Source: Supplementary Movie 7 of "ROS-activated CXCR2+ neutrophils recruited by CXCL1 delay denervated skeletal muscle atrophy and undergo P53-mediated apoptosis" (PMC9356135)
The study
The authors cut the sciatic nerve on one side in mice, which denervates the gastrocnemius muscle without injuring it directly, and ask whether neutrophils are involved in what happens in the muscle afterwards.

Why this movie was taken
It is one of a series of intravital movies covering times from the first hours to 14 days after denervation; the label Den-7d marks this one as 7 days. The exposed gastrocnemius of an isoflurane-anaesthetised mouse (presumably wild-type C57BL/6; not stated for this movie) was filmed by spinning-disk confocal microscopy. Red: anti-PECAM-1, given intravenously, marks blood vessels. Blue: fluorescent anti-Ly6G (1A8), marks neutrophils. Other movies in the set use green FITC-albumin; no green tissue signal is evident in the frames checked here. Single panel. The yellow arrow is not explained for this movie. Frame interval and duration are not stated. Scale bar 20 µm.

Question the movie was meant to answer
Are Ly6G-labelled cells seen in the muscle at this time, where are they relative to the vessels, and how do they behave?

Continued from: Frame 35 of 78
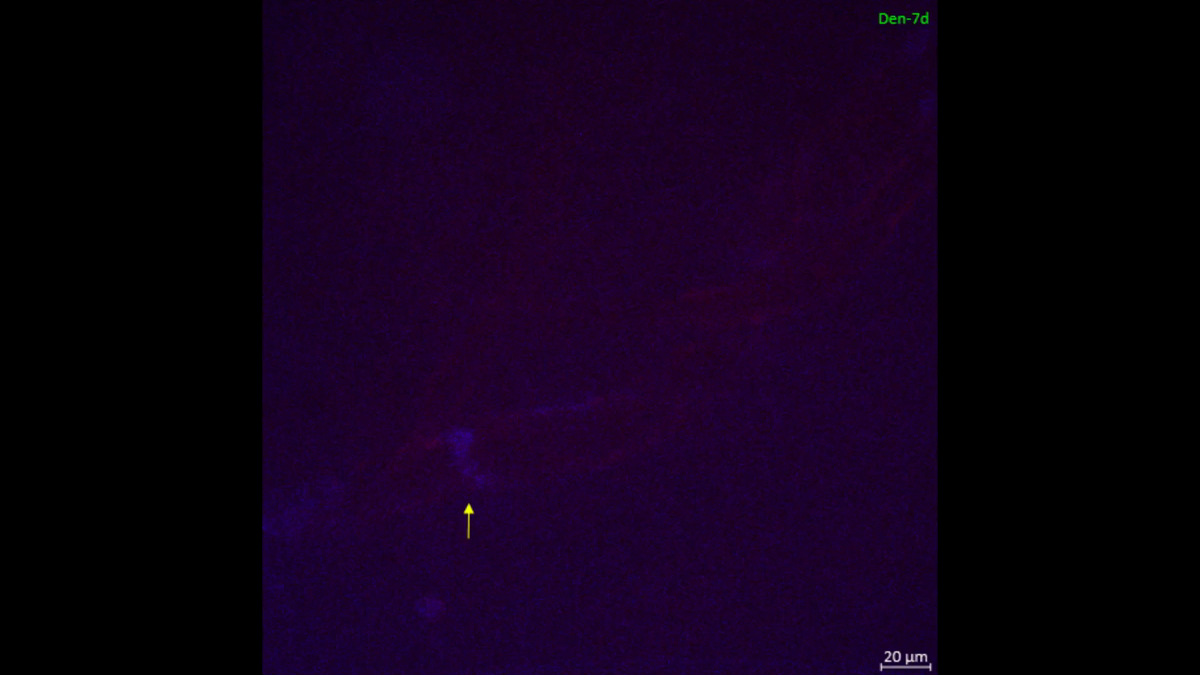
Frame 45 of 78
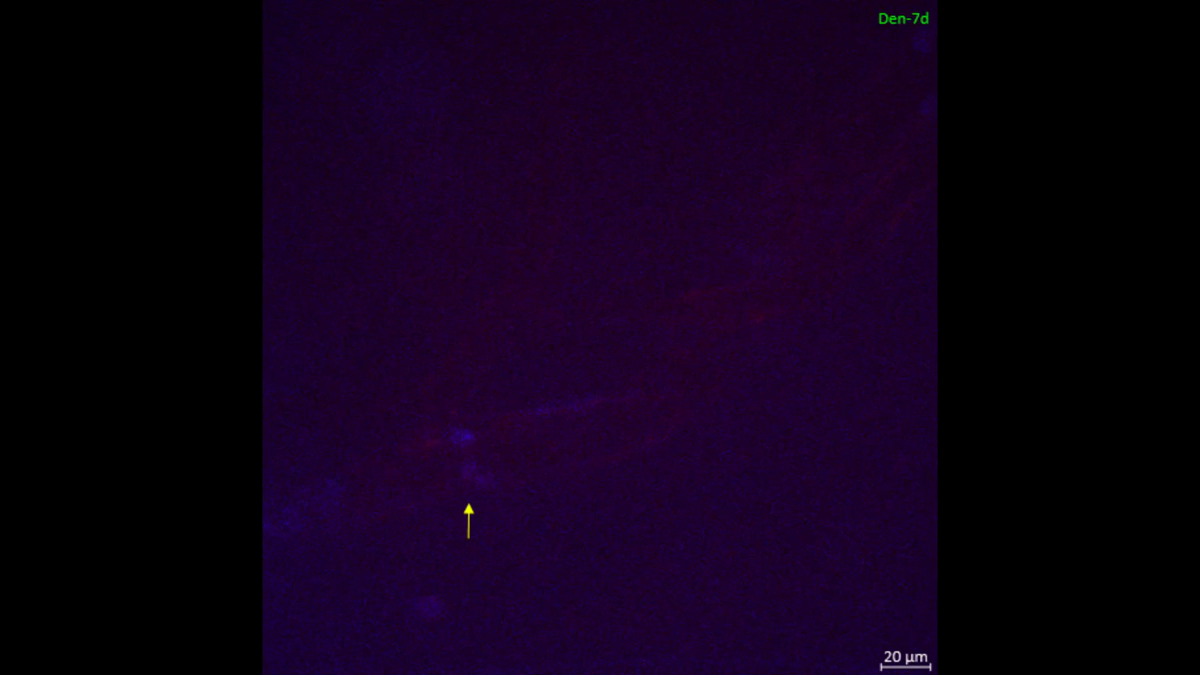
The cluster by the arrow has come apart across the lumen, the strongest evidence so far that it held more than one neutrophil. The column is continuous at first, then its middle disappears between two frames. This leaves a compact upper body about 9 µm wide and a fainter, lobed foot at the lower wall, with a gap of roughly 5 µm that persists. A middle cell probably lost its contacts while both ends stayed adherent. Just as the gap opens, a faint Ly6G-positive patch appears in the lumen about 20 µm downstream, lies some 13 µm farther on in the next frame, then is gone, as if the freed cell were swept away; a passing cell is equally possible. One stretched cell drawing in its bridge also remains possible.

Near the field edge, a traveller becomes a retained cell. The neutrophil that arrived on the upper wall moves only about 3 µm more, brightens over two or three frames, then keeps its place to within about 1 µm, the clearest passage from travel to arrest seen here. The earlier cell holds by the opposite wall. Past the bend a faint body, probably another roller, advances about 16 and then 20 µm toward these cells and is lost beside them.

The upper-wall strip holds position, and the faint cell past the bend fades at the end. None crosses the wall.

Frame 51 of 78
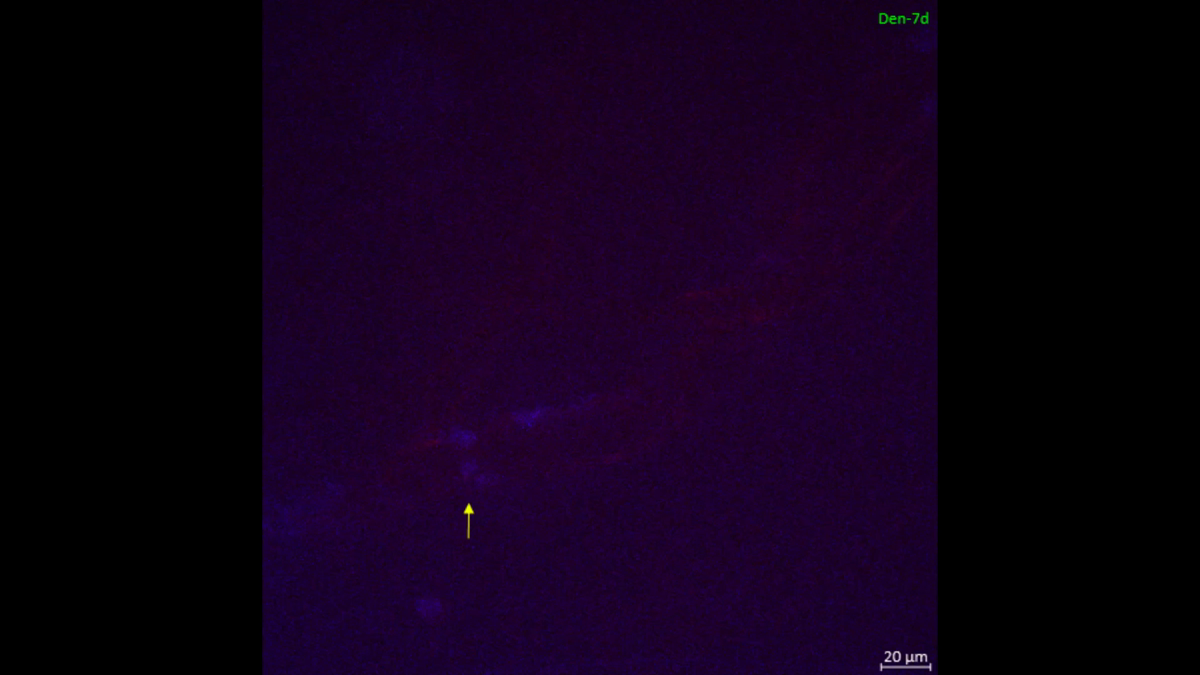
Another neutrophil probably comes in through the side branch, brushes the arrested cell on the upper wall and moves downstream. The upper Ly6G-positive body by the arrow is compact at first, then gains a lobe reaching about 8 µm above it, on the branch side, for one frame. As the lobe goes, the upper-wall strip gains faint signal at its upstream end, and there a bright body about 10 µm across or slightly more now sits, some 27 µm downstream of the arrow's upper cell. This repeats the route inferred earlier, so converging flow, as in a venule, gains support. A brief protrusion from the arrested cell and an unrelated arrival, or a strip cell rounding up, remain possible. One bright frame cannot establish adhesion.

The gap across the lumen persists, and the lower foot now resolves into two lobes, which favours separate cells. Past the bend, faint signal returns intermittently, so that cell's earlier fading was probably a focus effect. Both field-edge cells, one by each wall, hold position.

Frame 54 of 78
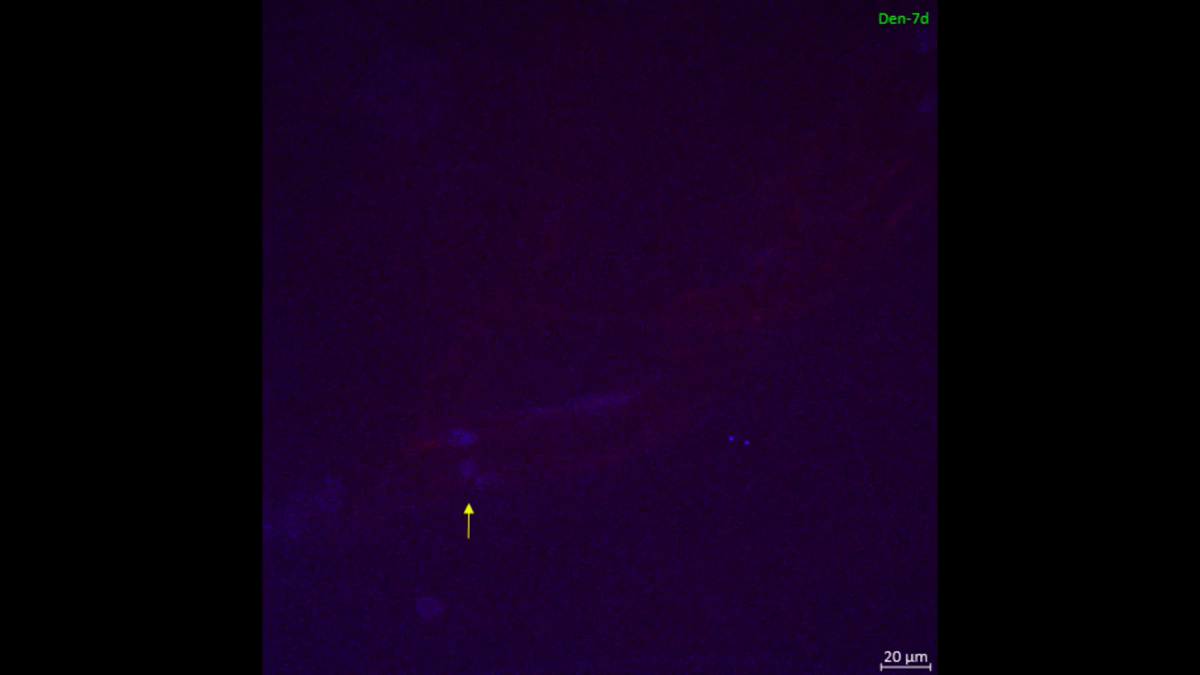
The neutrophil that reached the upper wall rolls along it instead of arresting. The bright Ly6G-positive body moves downstream by about 8 µm, then about 12 µm, staying beside the wall and becoming more compact. Steps of about one cell diameter, growing longer, suggest that selectin bonds are breaking at the rear somewhat faster than new ones hold at the front, without enough integrin binding to stop the cell. Such sustained travel makes a strip cell rounding up in place unlikely.

In the last step the compact body gives way to a fainter band about 20 µm long, centred roughly another 13 µm downstream, with a thin line of signal behind it. The roller may be overlapping flattened strip cells, or it may have left focus and exposed them; one frame cannot show spreading.

The arrow's upper cell and two-lobed foot stay attached across the gap, so arrest and rolling coexist within the same vessel segment. No neutrophil crosses the wall.

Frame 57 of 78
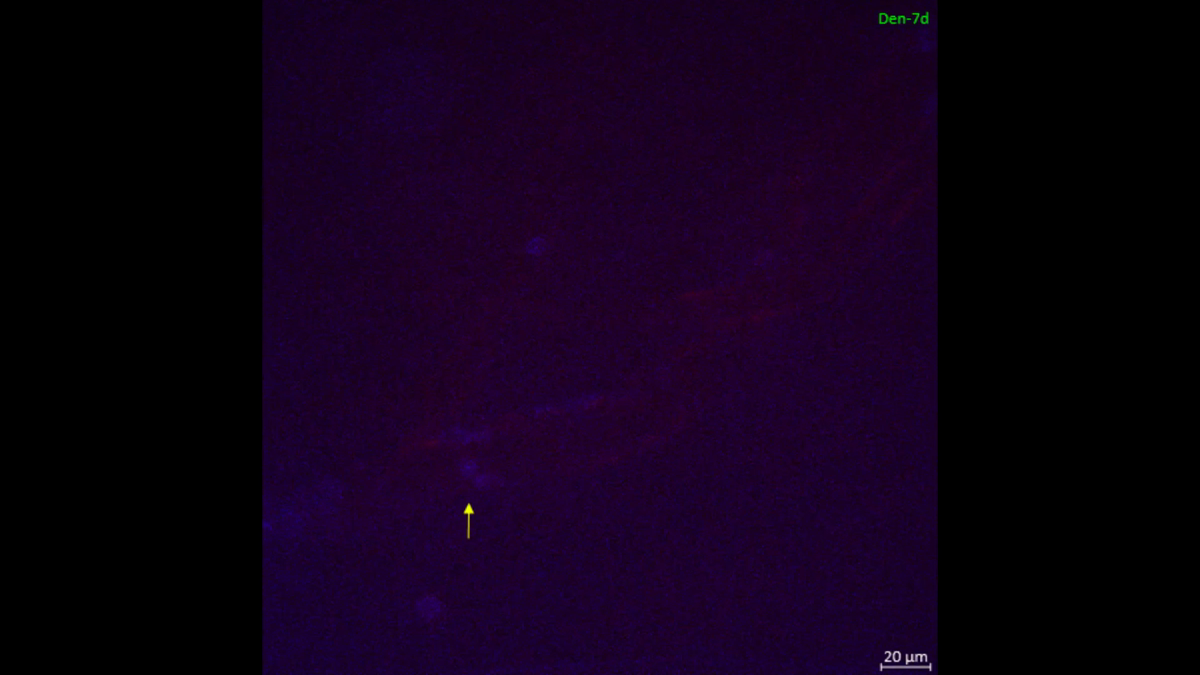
The side branch appears to deliver another neutrophil, this time slowly. A rounded Ly6G-positive cell about 8 µm across appears above the main vessel, then moves roughly 3 µm in each of two frames toward it, between the faint PECAM-1 lines that descend to the cluster. This repeats the creeping seen earlier and fits slow rolling or crawling inside the branch, though a cell lying above or below the branch cannot be excluded in one focal plane.

The roller has probably left the upper wall: a faint body appears about 40 µm downstream, advances another 11 µm, then is lost. The strip it reached again resolves into small, stationary bodies, so the broad band was more likely overlap than newly spread cells.

By the arrow, the upper cell dims over two frames and ends a few micrometres longer along the wall. The total Ly6G signal there falls little while its peak halves, so the signal is mostly being spread out rather than lost, either because the cell flattens or because two overlapping cells draw apart. The two-lobed foot stays put.

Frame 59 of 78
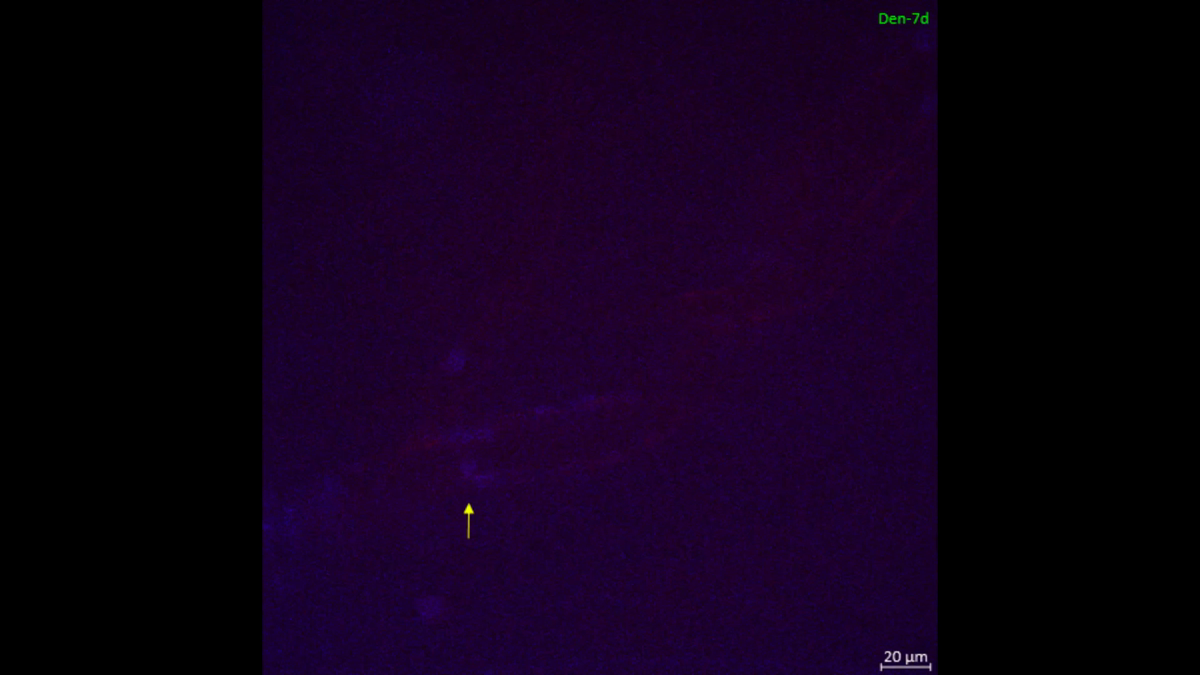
The side-branch neutrophil probably lets go of the wall and is carried toward the main vessel. The rounded Ly6G-positive cell that had crept only about 3 µm per frame leaves its place, with a faint, drawn-out trace about 14 µm ahead of it one frame later. A similar cell then sits a further 40 µm or so along, roughly 30 µm short of the arrow's upper cell. This nearly repeats the earlier slow-then-fast passage along the same path. If it is one cell, such an acceleration fits broken adhesive bonds and transport by blood better than crawling through tissue, so the branch gains support. A second cell arriving as the first leaves focus remains possible.

The arrow's upper cell stays elongated along the wall, about 20 µm, through all three frames. That makes brief defocus less likely and favours flattening, or two cells lying side by side. The lower foot and upper-wall strip stay put.

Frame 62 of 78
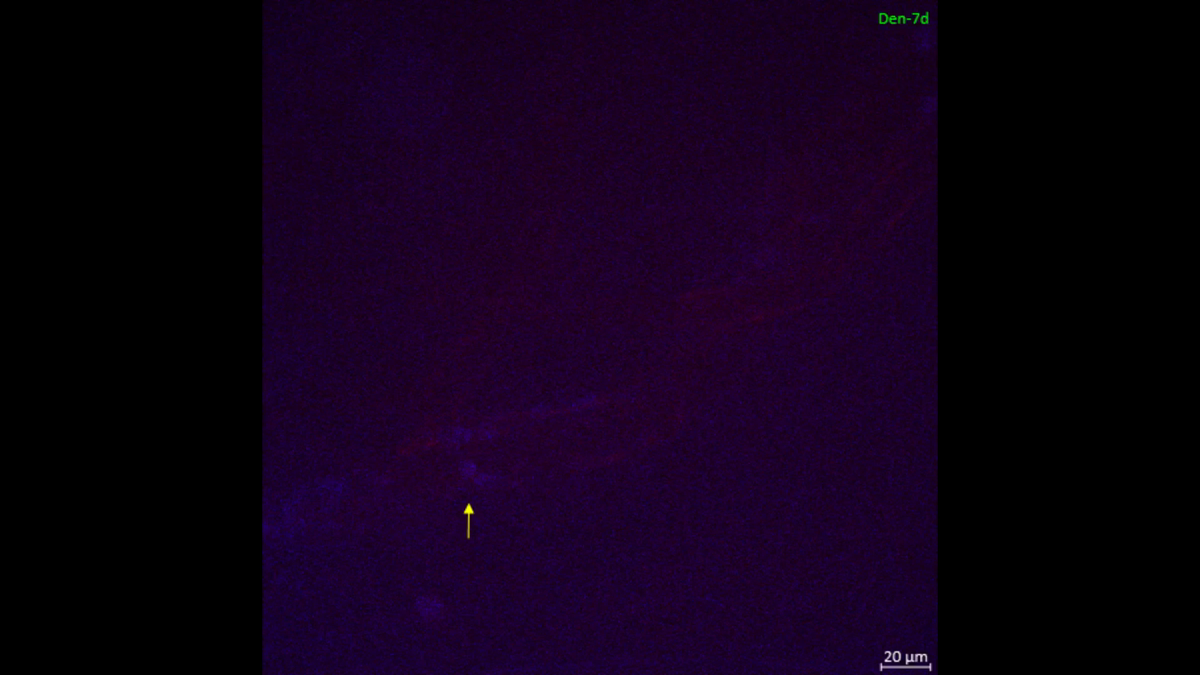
The neutrophil in the side branch slows again before it disappears: after its fast run of more than 50 µm, the rounded Ly6G-positive cell advances only about 6 µm toward the junction, then is gone one frame later. If it is the same cell, this fits brief recapture by endothelium and renewed release, or slower flow near the junction. Faint PECAM-1 lines on either side of this spot strengthen the case for a branch. No matching cell appears on the upper wall, so its entry into the main vessel was not caught; fast transport or loss of focus could explain that.

The arrow's upper signal now repeatedly resolves into two small bodies about 8–10 µm apart, so its elongation is better read as two neighbouring neutrophils drawing apart than as one cell flattening, though one lobed cell remains possible. They and the two-lobed foot stay attached. The upper-wall strip dims without moving, and past the bend faint spots come and go.

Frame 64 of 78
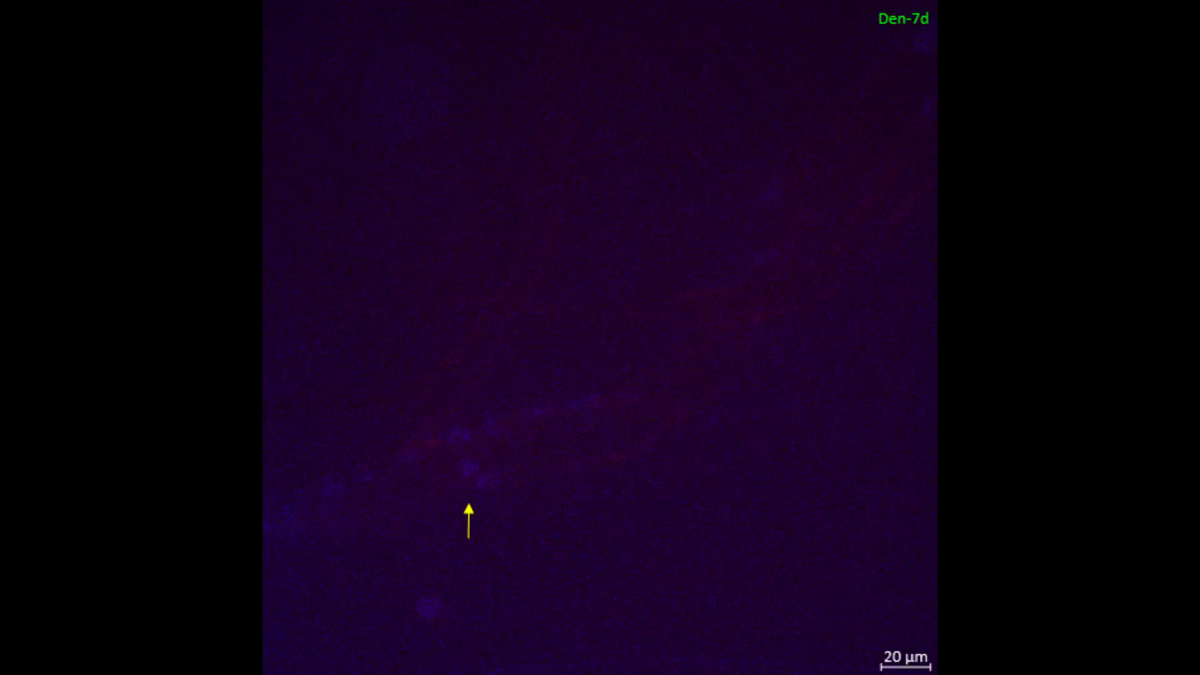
The two neutrophils on the upper wall by the arrow separate further, which makes one lobed cell less likely. The upstream body keeps its place, while the downstream one now sits about 4–5 µm away from its former position, widening the spacing from roughly 10 to 14 µm. It may be creeping along the endothelium toward the upper-wall strip, as integrin-bound neutrophils do when they crawl in other inflamed venules, although a newly arrived cell or focus could produce so small a change.

Another faint Ly6G-positive body appears beside the upper wall about 22 µm upstream of the arrow's upper cell. It may be a neutrophil arriving through the main vessel, but the PECAM-1 pattern shifts too, so it may only have come into focus. A faint new spot past the bend is equally uncertain.

The two-lobed foot, the strip and the upstream Ly6G signal stay put; no crossing is seen.

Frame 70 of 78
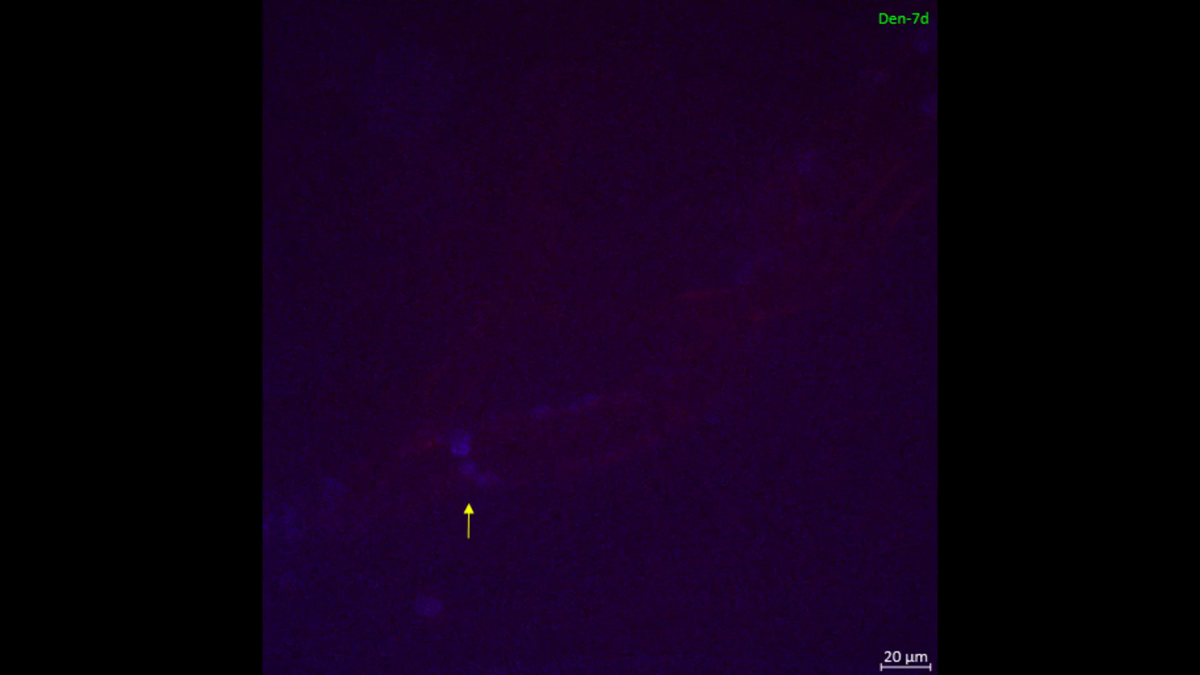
A neutrophil arrives through the main vessel and slows against the arrested cell by the arrow, beginning to rebuild the cluster that came apart. A Ly6G-positive body lingers upstream beside the upper wall, brightens into a rounded cell, then advances about 12, 5 and 4 µm before almost stopping. Such deceleration fits rolling that passes to firmer, probably integrin-mediated adhesion, but the attached neutrophil may simply be blocking its path. The two merge into one body about 9 by 12 µm, reaching toward the lower foot and leaving a gap of only a few micrometres. This is the best case so far at the arrow for neighbours helping retain a passing cell, though most earlier pauses ended in release.

The second upper-wall body seems to have been a roller rather than a creeping cell: it moves about 10 µm downstream, and a similar cell then appears along the strip.

Past the bend, a faint body advances by several micrometres per frame, as in rolling, while other spots come and go. The foot and both field-edge cells stay put; no crossing is seen.

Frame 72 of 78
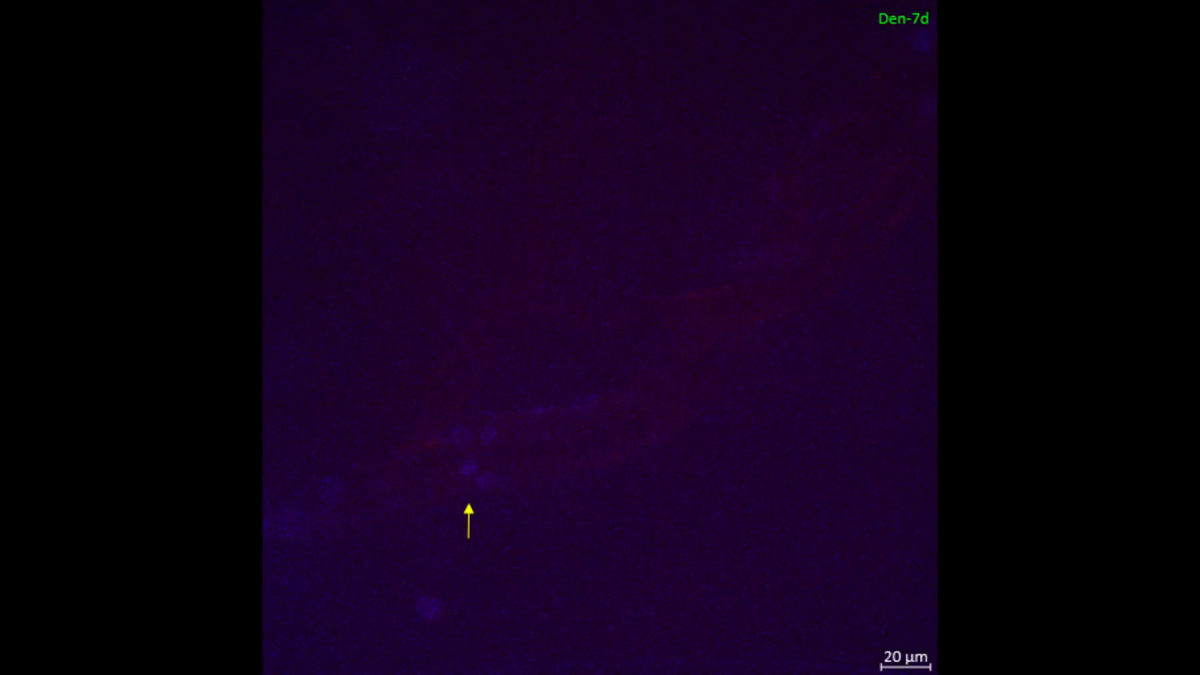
The rebuilt cluster does not last. The newcomer's pause by the arrow ends in release, so the case for neighbours helping to retain it is weakened. The merged Ly6G-positive body first stretches, with a lobe toward the upper wall, then resolves into two. A dimmer cell remains at the wall, and a second body now sits about 12 µm farther downstream, roughly one cell diameter, reopening the gap above the lower foot. The newcomer probably rolled around the attached cell as its bonds gave way, though the attached cell may have left instead. Earlier, a second upper-wall body separated at similar spacing and then rolled on.

Past the bend, a faint neutrophil advances about 7 and then 8 µm toward the field edge, consistent with rolling.

The foot now reads clearly as two bodies, supporting separate cells. They and the upper-wall strip stay put; no crossing is seen.

